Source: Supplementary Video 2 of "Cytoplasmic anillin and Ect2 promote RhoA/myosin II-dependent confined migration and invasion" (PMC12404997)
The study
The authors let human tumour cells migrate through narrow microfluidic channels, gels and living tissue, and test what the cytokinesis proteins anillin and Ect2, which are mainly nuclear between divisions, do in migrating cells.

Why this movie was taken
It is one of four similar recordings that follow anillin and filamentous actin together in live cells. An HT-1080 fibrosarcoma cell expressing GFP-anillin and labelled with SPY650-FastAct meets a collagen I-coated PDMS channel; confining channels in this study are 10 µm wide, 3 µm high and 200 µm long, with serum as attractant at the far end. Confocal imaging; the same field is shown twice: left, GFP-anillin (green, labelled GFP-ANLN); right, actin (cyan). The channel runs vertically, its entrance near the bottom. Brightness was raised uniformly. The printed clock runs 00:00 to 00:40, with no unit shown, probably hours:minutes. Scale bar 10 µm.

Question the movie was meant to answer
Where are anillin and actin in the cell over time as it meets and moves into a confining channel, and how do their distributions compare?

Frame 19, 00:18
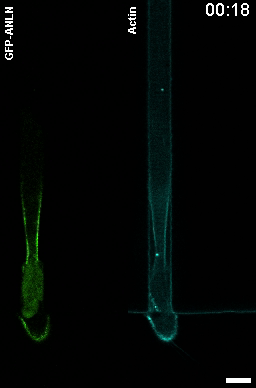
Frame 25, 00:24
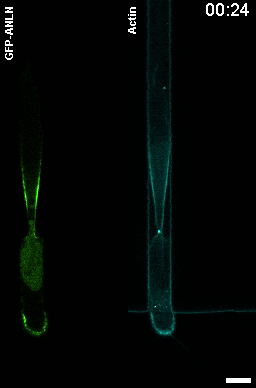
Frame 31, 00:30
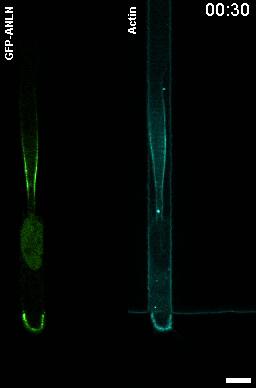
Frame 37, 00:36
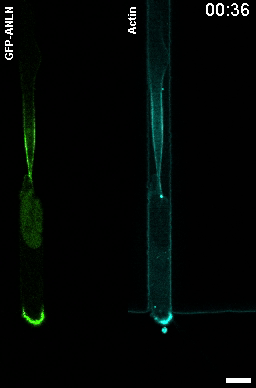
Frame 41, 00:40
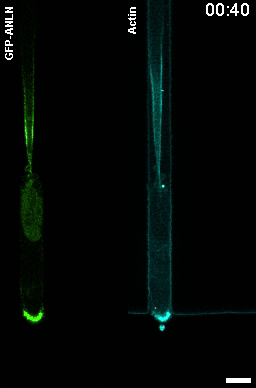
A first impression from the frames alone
Strong cortical anillin is largely confined to cortex not pressed against a channel wall. Seen: anillin is strong on flanks pulled off the walls and on the free rear cup. It is nearly absent along the sides of the compartment behind the nucleus, where the cell fills the channel and actin is present. Inference: loss of wall support or adhesion, or free curvature and tension, may license anillin binding. The rule is imperfect: distal cables that are off the wall carry little anillin. Causality may also run the other way, with anillin-rich contractile cortex peeling away.

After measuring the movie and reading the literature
Wall contact does not decide where anillin goes
In one cell the protein anillin is brightest where the surface has pulled off the channel wall and at the free rear end, but in three of five other cells filmed by the same authors it is also strong on surface lying along the wall, so wall contact alone does not decide where it goes.

First, what could not be tested: these movies carry no myosin, tension or adhesion readout, no altered coating, and timing was measured in one cell only. The cause therefore stays open.

A tumour cell squeezes into a 10 µm channel while its cortex shortens in front and behind. The first reader saw bright GFP-anillin on flanks off the walls and on the free rear cup, little on sides filling the channel, and proposed that losing the wall licenses binding.

The contrast is real in this cell: rear sides read 9 grey levels, the rear cup 98; front cortex touching the wall reads 12, and 43, 88 and 56 with growing gaps. Actin is present on the rear sides, though about half of its reading is dye on the wall.

As a general rule it fails. In three of five other movies (Videos 3, 4 and 6) wall-filling stretches carried a clear anillin edge, in 18-41% of columns over the relevant periods, without a matching edge in NLS-mCherry where that could be measured (seen). That is a minority of columns and it varies with time: late in Video 3 it is 0-8%. Videos 1 and 5, judged by eye, look more like the rule.

Within the main cell, opposite sides of 176 matched rows, one touching and one free, differ only 1.2-fold, and actin predicts anillin better than wall gap. Cortex farthest from the wall dims again.

Several results favour the first reader. The free side is still the brighter one. Half-maximum comes with or after detachment in 35 of 36 row-sides, although a low threshold is crossed first in 28 of 35; the order depends on threshold. Pooled edge ratios in Videos 3-5 lean toward wall-free cortex. A modest boost from detachment remains possible; a strict licence does not.

I favour anillin following actin-rich and probably contracting cortex, which often leaves the wall (60%). What is seen is location and partial timing; contraction as the driver is inferred. It agrees with the source paper, where anillin and actin build up together at the poles and anillin needs its actomyosin-binding domains, and where RhoA activity is polarised. Extended Data Fig. 2e already shows lateral strands, and Extended Data Fig. 2j-o follows this experiment at the rear membrane only. Loss of adhesion is known to remodel the cortex in HeLa cells (PMC10165398).

Little is left as new: a lateral band ahead of the nucleus, not scored by the authors, timed in one cell.

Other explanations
1. Loss of wall contact licenses anillin. For: contrast in the main cell, 1.2-fold free-side excess, half-maximum at or after detachment in 35 of 36 row-sides, pooled ratios in Videos 3-5. Against: strong wall-apposed anillin in 3 of 5 movies, dim far-detached cortex, early rise before the gap. As a strict rule 5%; as a modest booster on top of another cause 25-30%.
2. Free-pole curvature or tension as main cause, 10%. For: bright caps. Against: bright wall-parallel sides in Videos 4 and 6. Curvature was not measured.
3. Anillin-rich cortex contracts and peels off. For: low-threshold onset before the gap, 28 of 35. Against: half-maximum not earlier. Compatible with the best explanation; not separable here.
4. Optical effect (edge-on cortex, wall edge, partial volume) as whole cause, 5%. Against: NLS-mCherry edges near 1.0-1.1 in Videos 3, 4 and early Video 6. The main movie has no volume marker, so it is untested there.
5. Front/rear RhoA polarity sets the zones irrespective of the wall. For: RhoA polarity in Fig. 1c,e. Untested here; overlaps with the best explanation.

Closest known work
PMC12404997 (source, opened, read in part): nearest. Same: anillin with actin at poles, weak sides, recruitment by actomyosin binding. Different: lateral cortex not scored against wall distance or detachment.
PMC10802709 (preprint of it, opened at keywords): same polar result, no wall analysis found.
PMC10165398 (opened at keywords): partial loss of adhesion triggers ROCK/actomyosin cortical remodelling with more cortical actin and pERM, not needing Ect2. Same idea that de-adhesion changes the cortex; HeLa, enzymatic release, and no anillin passage returned.
PMC4598863 (abstract only): rear actin sheath in confined Dictyostelium. PMC13689686 (abstract only): septins on perinuclear actomyosin cables in confined migration.
Left as new: only the unscored lateral band ahead of the nucleus and its timing, in 1 cell.

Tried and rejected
Wall gap as the governing variable. A timing test: threshold-dependent, fixed channel positions, cortex not tracked, 2-minute sampling; it cannot settle cause. Actin half-maximum preceded anillin half-maximum by a median 2 min (0-8), but I took the actin maximum only up to the anillin peak, which biases actin early, so I do not rely on it. Pooled contact/off comparison: ratios lean to off-wall cortex in Videos 3-5, while absolute off-wall values in Video 3 are lower because tips and wisps are pooled in; mixed in Video 6. Both-wall count includes nuclear columns, which lowers the fraction, and possibly columns near tips; printed output was cut after main frame 37. Video 6 NLS control fails after frame 260. Wall-dye background cannot explain the green contrast (green background about 1). Video 1 and Video 5 were not put through the both-wall count. Literature searches returned no paper on anillin versus wall contact.

